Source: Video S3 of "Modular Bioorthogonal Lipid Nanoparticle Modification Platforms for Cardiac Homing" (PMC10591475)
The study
The authors coat lipid nanoparticles (LNPs) with two-part membrane-binding proteins joined by SpyCatcher/SpyTag chemistry, and test their interaction with fibronectin-producing cells and zebrafish larvae.

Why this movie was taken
It is part of the tests under flow. Live mouse C2C12 myoblasts (250,000 cells) adhere in a flow channel while 1:3-LNPs (about 1.5 × 10^10 vesicles in 25 mL of DMEM medium, per the video legend) are applied for 15 min at a shear stress given as 2 dynes; a separate movie covers the later wash. The 1:3 coat joins a GFP-containing membrane anchor with SpyCatcher to mCherry-SpyTag; it lacks the fibronectin-binding protein CshA and is a control for the CshA-containing 1:2 coat. Wide-field imaging, one merged panel: GFP (anchor) green, mCherry red, Hoechst 33342 (nuclei) blue, over a grey transmitted-light image. Frame interval and scale bar length are not stated for the movie; no clock is printed.

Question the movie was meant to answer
Do LNPs with this coat associate with the myoblasts under flow, and in which fluorescence channels is signal seen on or in the cells?

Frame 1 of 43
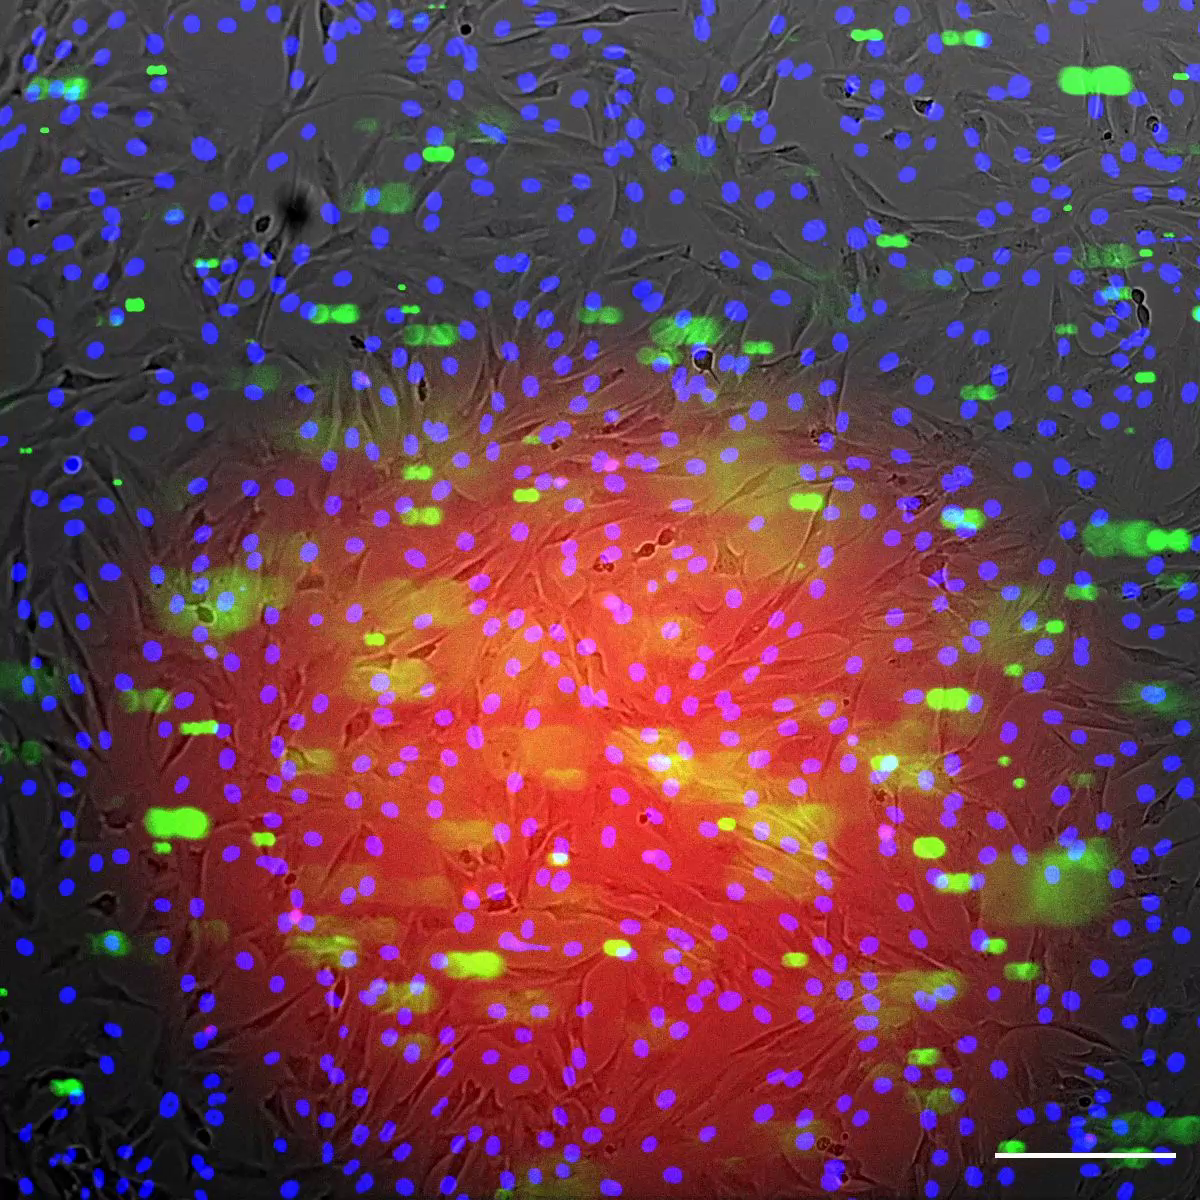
The system is a living, nearly confluent sheet of C2C12 myoblasts under flow, exposed to lipid nanoparticles that must reach the cell surface and hold on against shear. These muscle precursors spread, align with neighbours and deposit fibronectin, the ligand that CshA recognises. The 1:3 coat lacks CshA: its GFP anchor sits in the particle membrane and SpyCatcher covalently captures mCherry-SpyTag. It is not certain to be blind to fibronectin, because SpyCatcher was engineered from a domain of FbaB, a fibronectin-binding streptococcal adhesin [PMC6539128], and the authors report that SpyCatcher-bearing coats bound C2C12 cells without flow. The movie therefore asks how much association survives shear without CshA, through SpyCatcher, the anchor itself or nonspecific contact, and whether both halves of the coat appear together.

At this point the myoblasts are mostly adherent, spindle-shaped or spread, with single oval Hoechst-stained nuclei; a few dark, rounded bodies may be dying cells or debris. GFP appears mainly as paired or elongated bodies along one shared axis, unrelated to cell orientation, so they are probably material carried by the flow during exposure. Single nanoparticles could not be resolved at this size; the bodies may be aggregates, enlarged by defocus. mCherry forms a broad haze across many cells without following their outlines, consistent with out-of-focus or uneven wide-field signal. Neither channel yet establishes binding; that requires signal that stays with particular cells over time.

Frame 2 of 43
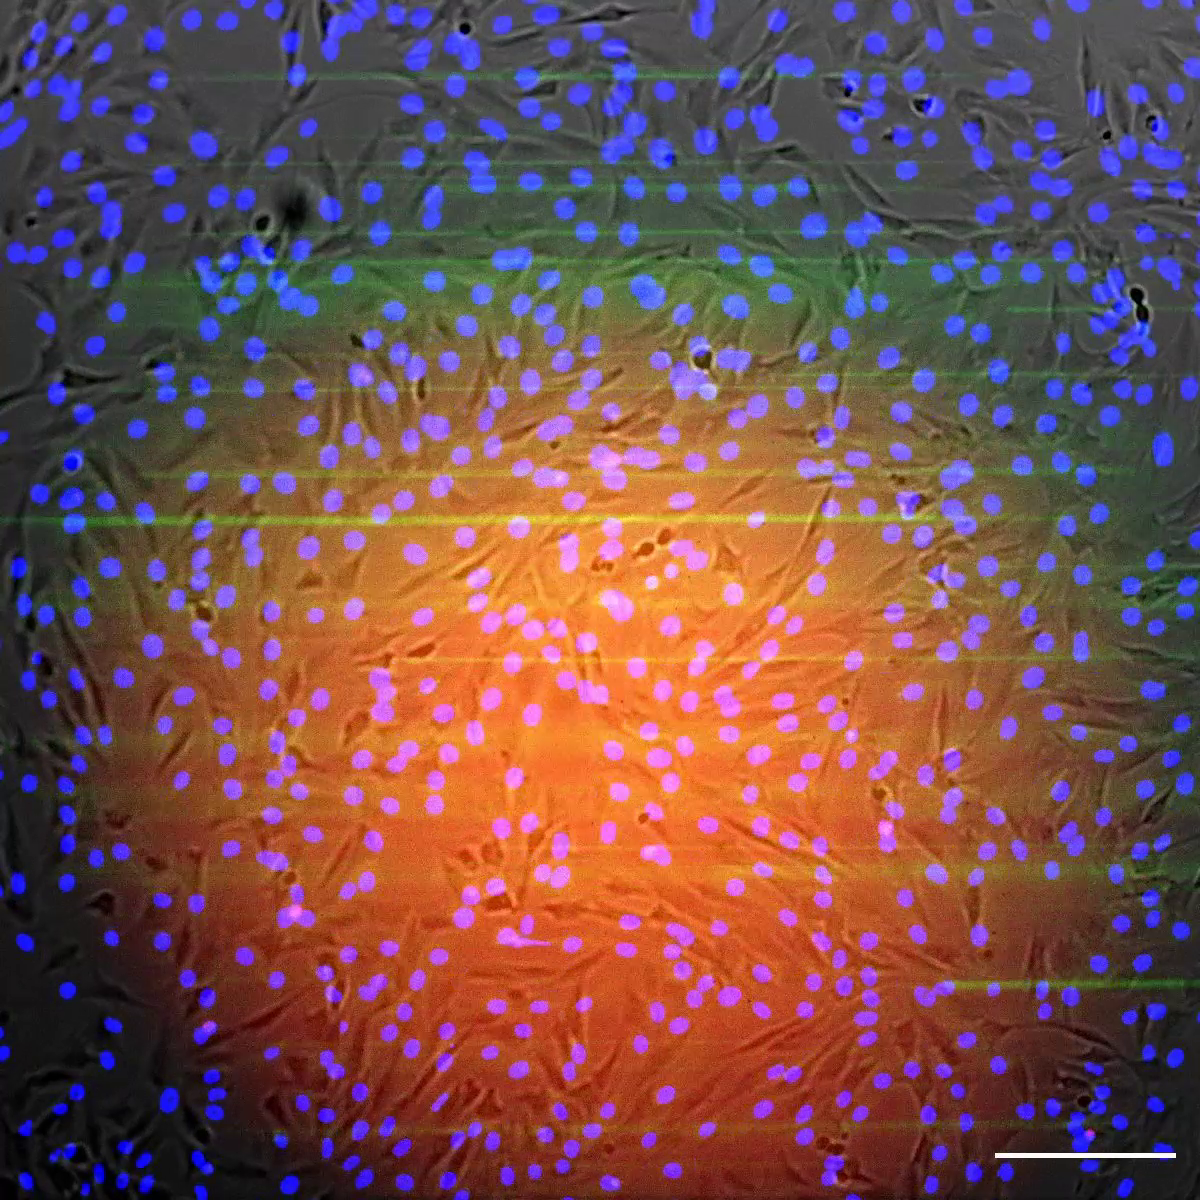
The flow is now sweeping GFP-bearing material past the myoblasts too fast to be caught as separate bodies. The short, paired bodies have given way to long, straight, parallel GFP streaks along the same axis, each probably one aggregate or particle cluster smeared during the exposure. This supports the earlier reading that the bodies were in transit, and suggests that they were drifting slowly before the pump flow rose. The streaks cross many cells without bending or stopping at them, and none of the conspicuous bodies has clearly remained in place, so lasting attachment is not evident.

The broad GFP haze that has joined the mCherry haze probably sums moving and out-of-focus particles in the liquid above. Overlap of two such hazes does not show an intact coat on cells. The mCherry haze keeps much the same centred extent, as expected from uneven illumination.

The myoblasts stay spread, and most nuclei hold their positions, so the sheet resists the shear.

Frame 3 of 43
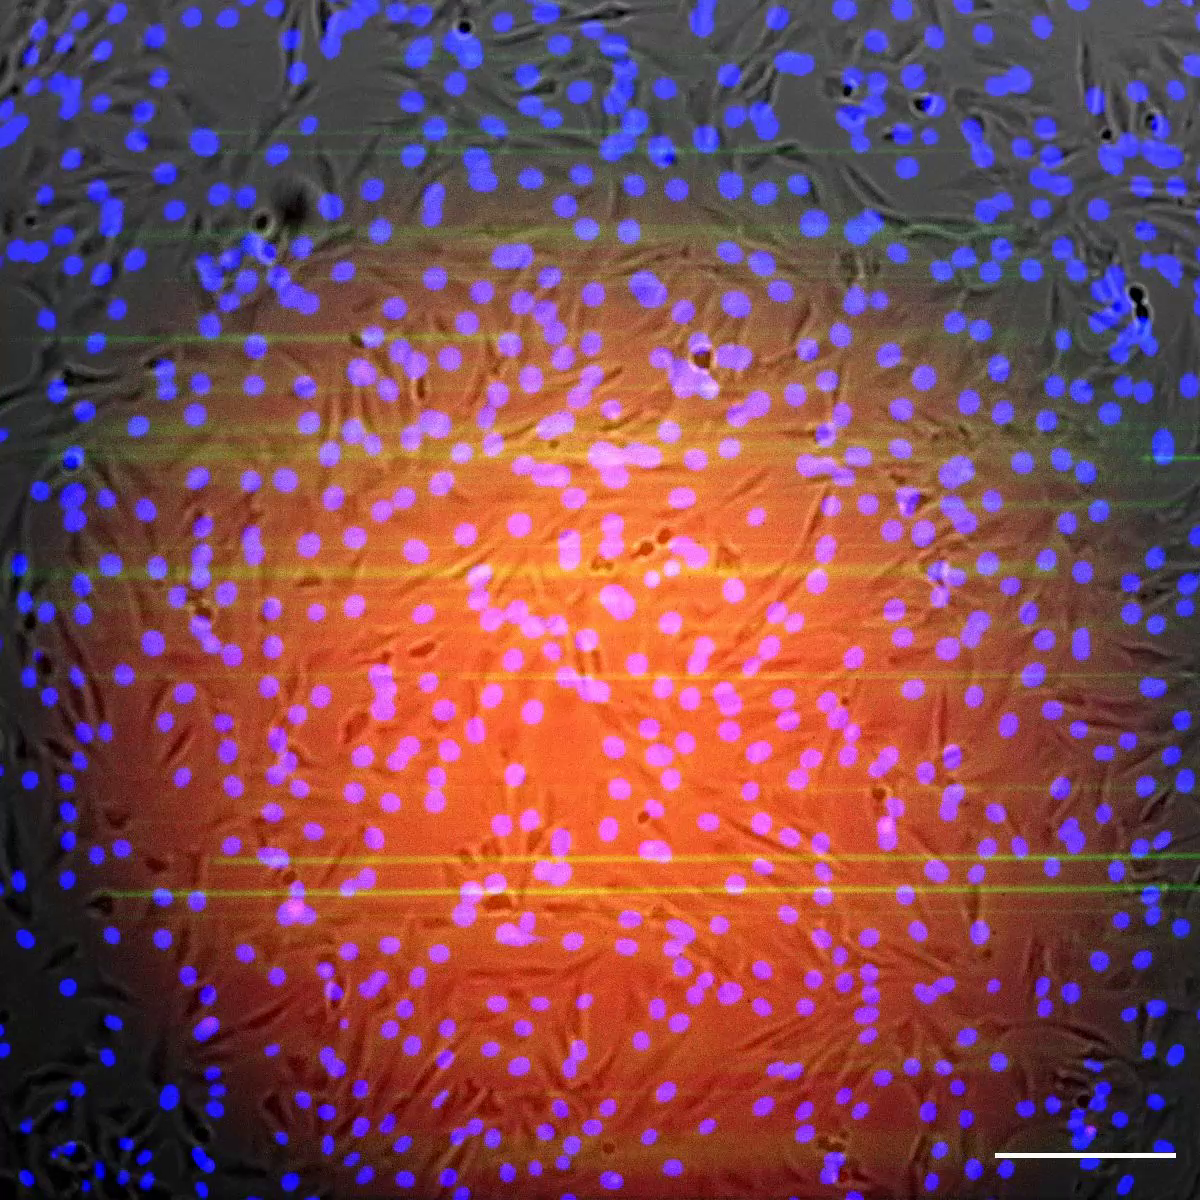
The flow keeps carrying GFP-bearing material over the myoblasts without visibly leaving it behind. The brightest GFP streaks of the previous frame are gone and new ones run in other lanes, as expected if different aggregates pass during each exposure. None bends or halts at a cell, so this interval again gives no sign of capture.

The mCherry haze now reaches further over the sheet, onto cells that had mainly a GFP haze, while that GFP haze has weakened. Fixed uneven illumination alone, as suggested earlier, does not explain this spread; more mCherry in the overlying medium, perhaps including uncoupled mCherry-SpyTag, or a change in display scaling could. It still crosses cell borders smoothly, and the pinkish nuclei are probably Hoechst overlaid by haze, not nuclear uptake. No distinct mCherry streaks accompany the GFP ones, so the moving bodies cannot be shown to carry both proteins.

The myoblasts and their nuclei stay in place.

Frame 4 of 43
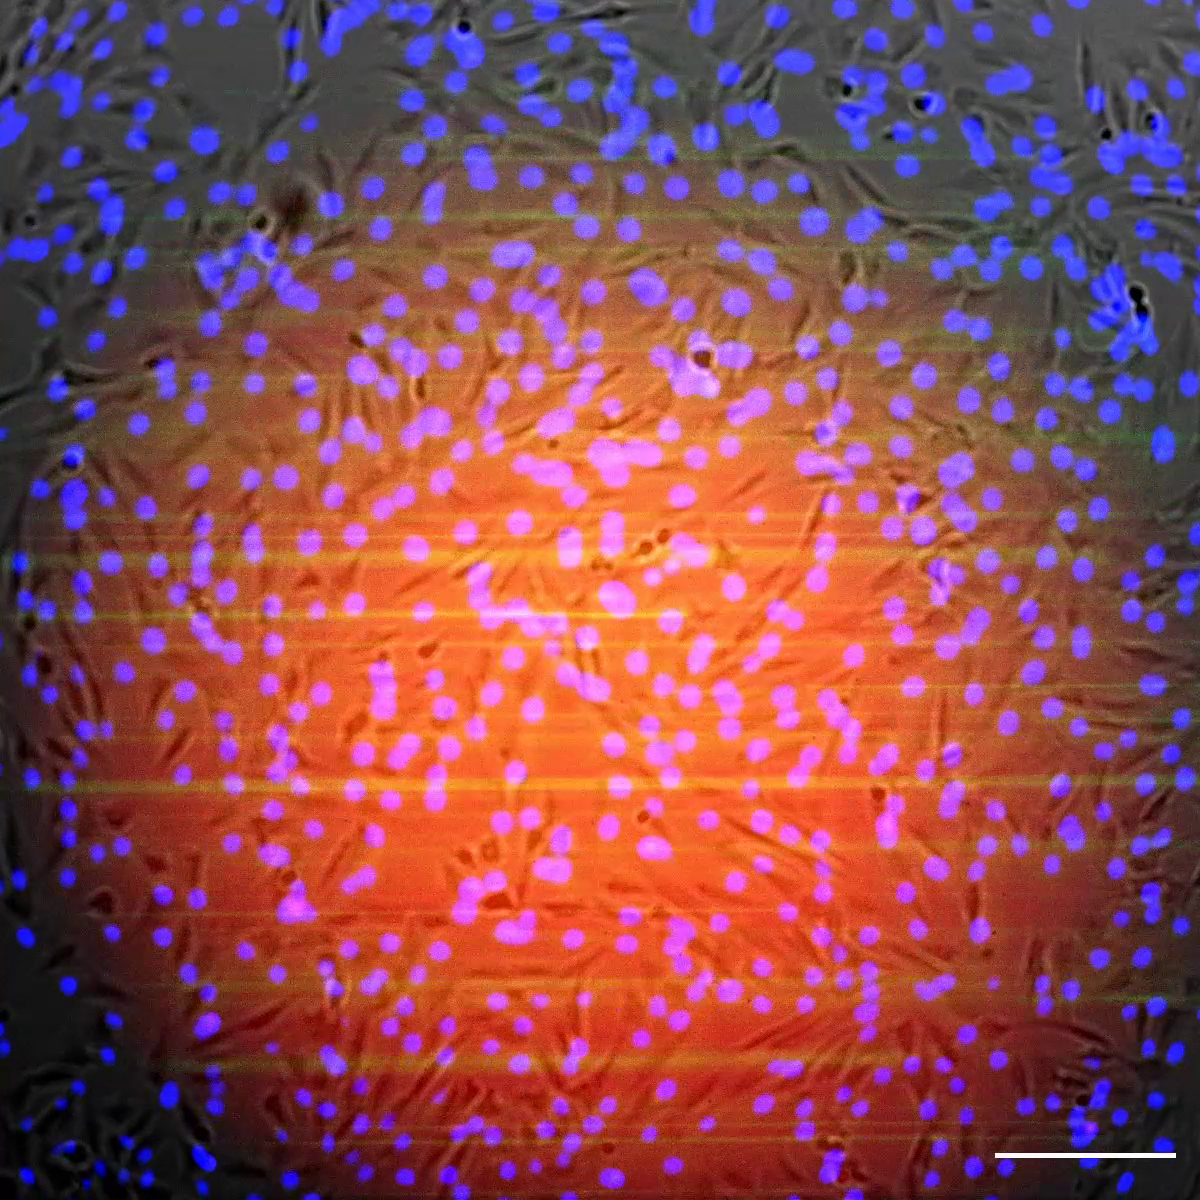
The flow keeps delivering coated material while the myoblasts hold little or none of it visibly. GFP streaks again occupy new lanes, and the two brightest of the previous frame have gone without leaving bright spots on the cells beneath. One streak stops mid-field near a cluster of nuclei, but no bright body sits at its end; the exposure probably began or ended while that aggregate was in transit, so this is not evidence of capture.

The mixed GFP and mCherry haze grows modestly brighter and extends a little further toward the upper-left cells. This fits more labelled material filling the overlying medium, although display scaling remains possible. If the coat were collecting on membranes, spindle outlines should begin to stand out in GFP or mCherry; instead, the haze passes smoothly over cells and gaps. Weak, uniform binding could still hide beneath it, which only the wash could reveal.

The nuclei and spread cell bodies keep their positions, so the sheet remains attached under flow.

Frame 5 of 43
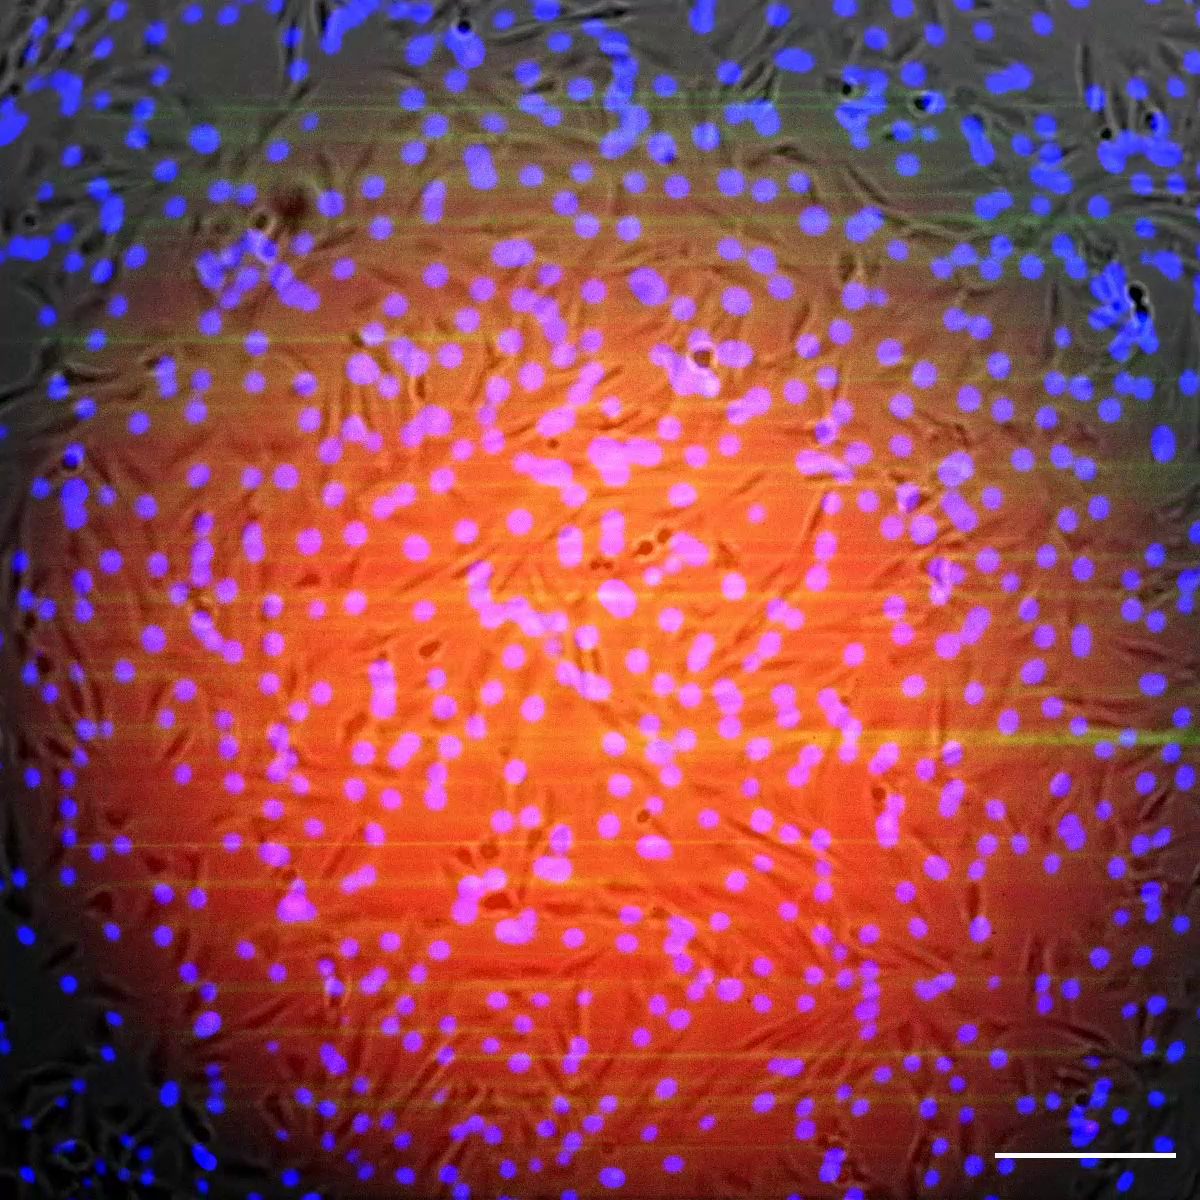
The myoblasts still show no visible capture of coated material. The GFP streak that stopped near the nuclear cluster has vanished without leaving a bright spot at its end, which strengthens the reading that its aggregate was simply in transit. The new streaks lie in other lanes; the broadest, toward the downstream or upstream edge of the sheet, is blurred and probably comes from an aggregate travelling well above the cells.

Such aggregates report delivery more than contact. Single nanoparticles probably have to diffuse through the slower fluid next to the cell surface before the coat could engage a membrane, and that population remains unresolved here.

The mCherry haze strengthens over the upper-left myoblasts while GFP there stays level and falls slightly over the centre. The haze still does not pick out spindle outlines, so labelled medium or display scaling explains it as well as binding would. Nuclei and spread cell bodies hold their places, showing that adhesion withstands the shear.

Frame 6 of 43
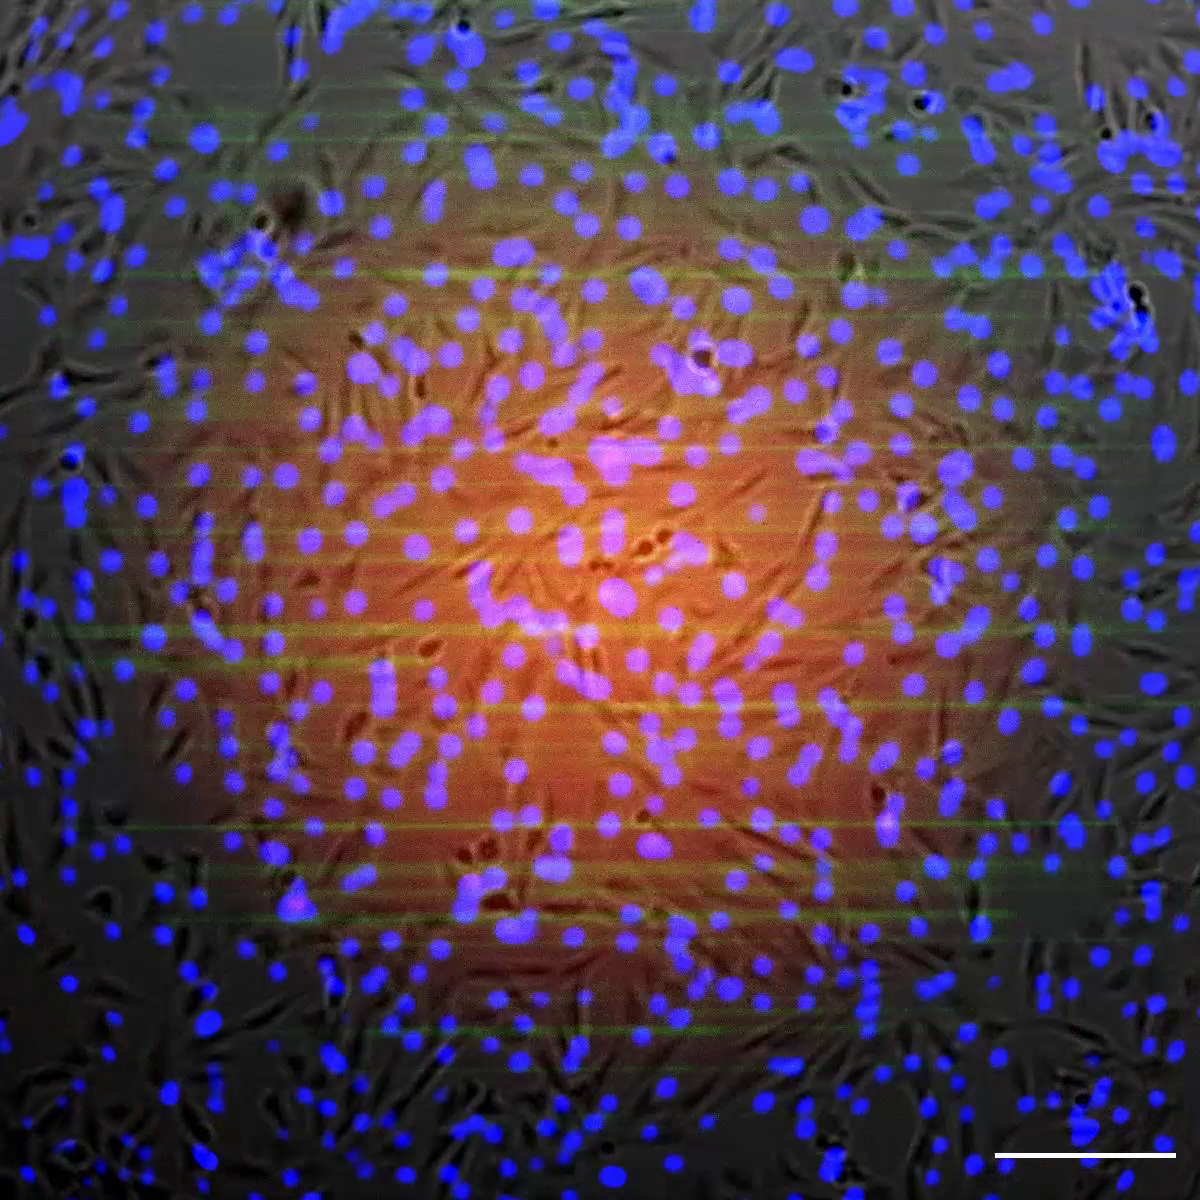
The mCherry signal over the myoblasts collapses within one interval to the centre of the sheet, which does not look like coat being lost from membranes. The outer cells return to their grey transmitted-light appearance. Firmly bound, covalently coupled mCherry should not leave so many cells together; mCherry in the overlying medium could be diluted or swept away. The fall is nearly confined to mCherry: GFP streaks stay as bright as before and the transmitted-light image is unchanged. A one-channel change in illumination, exposure or display would look the same, so the collapse alone does not prove that mCherry left.

Nuclei lose their pink tint along with the haze, which supports overlay rather than nuclear uptake. One nuclear cluster toward the lower left keeps a small pinkish spot while its neighbours lose theirs; this could be local mCherry association or a fluorescent dying cell, and only persistence would make it meaningful.

GFP streaks continue in new lanes without visible capture, so delivery has not stopped, and the sheet remains attached.

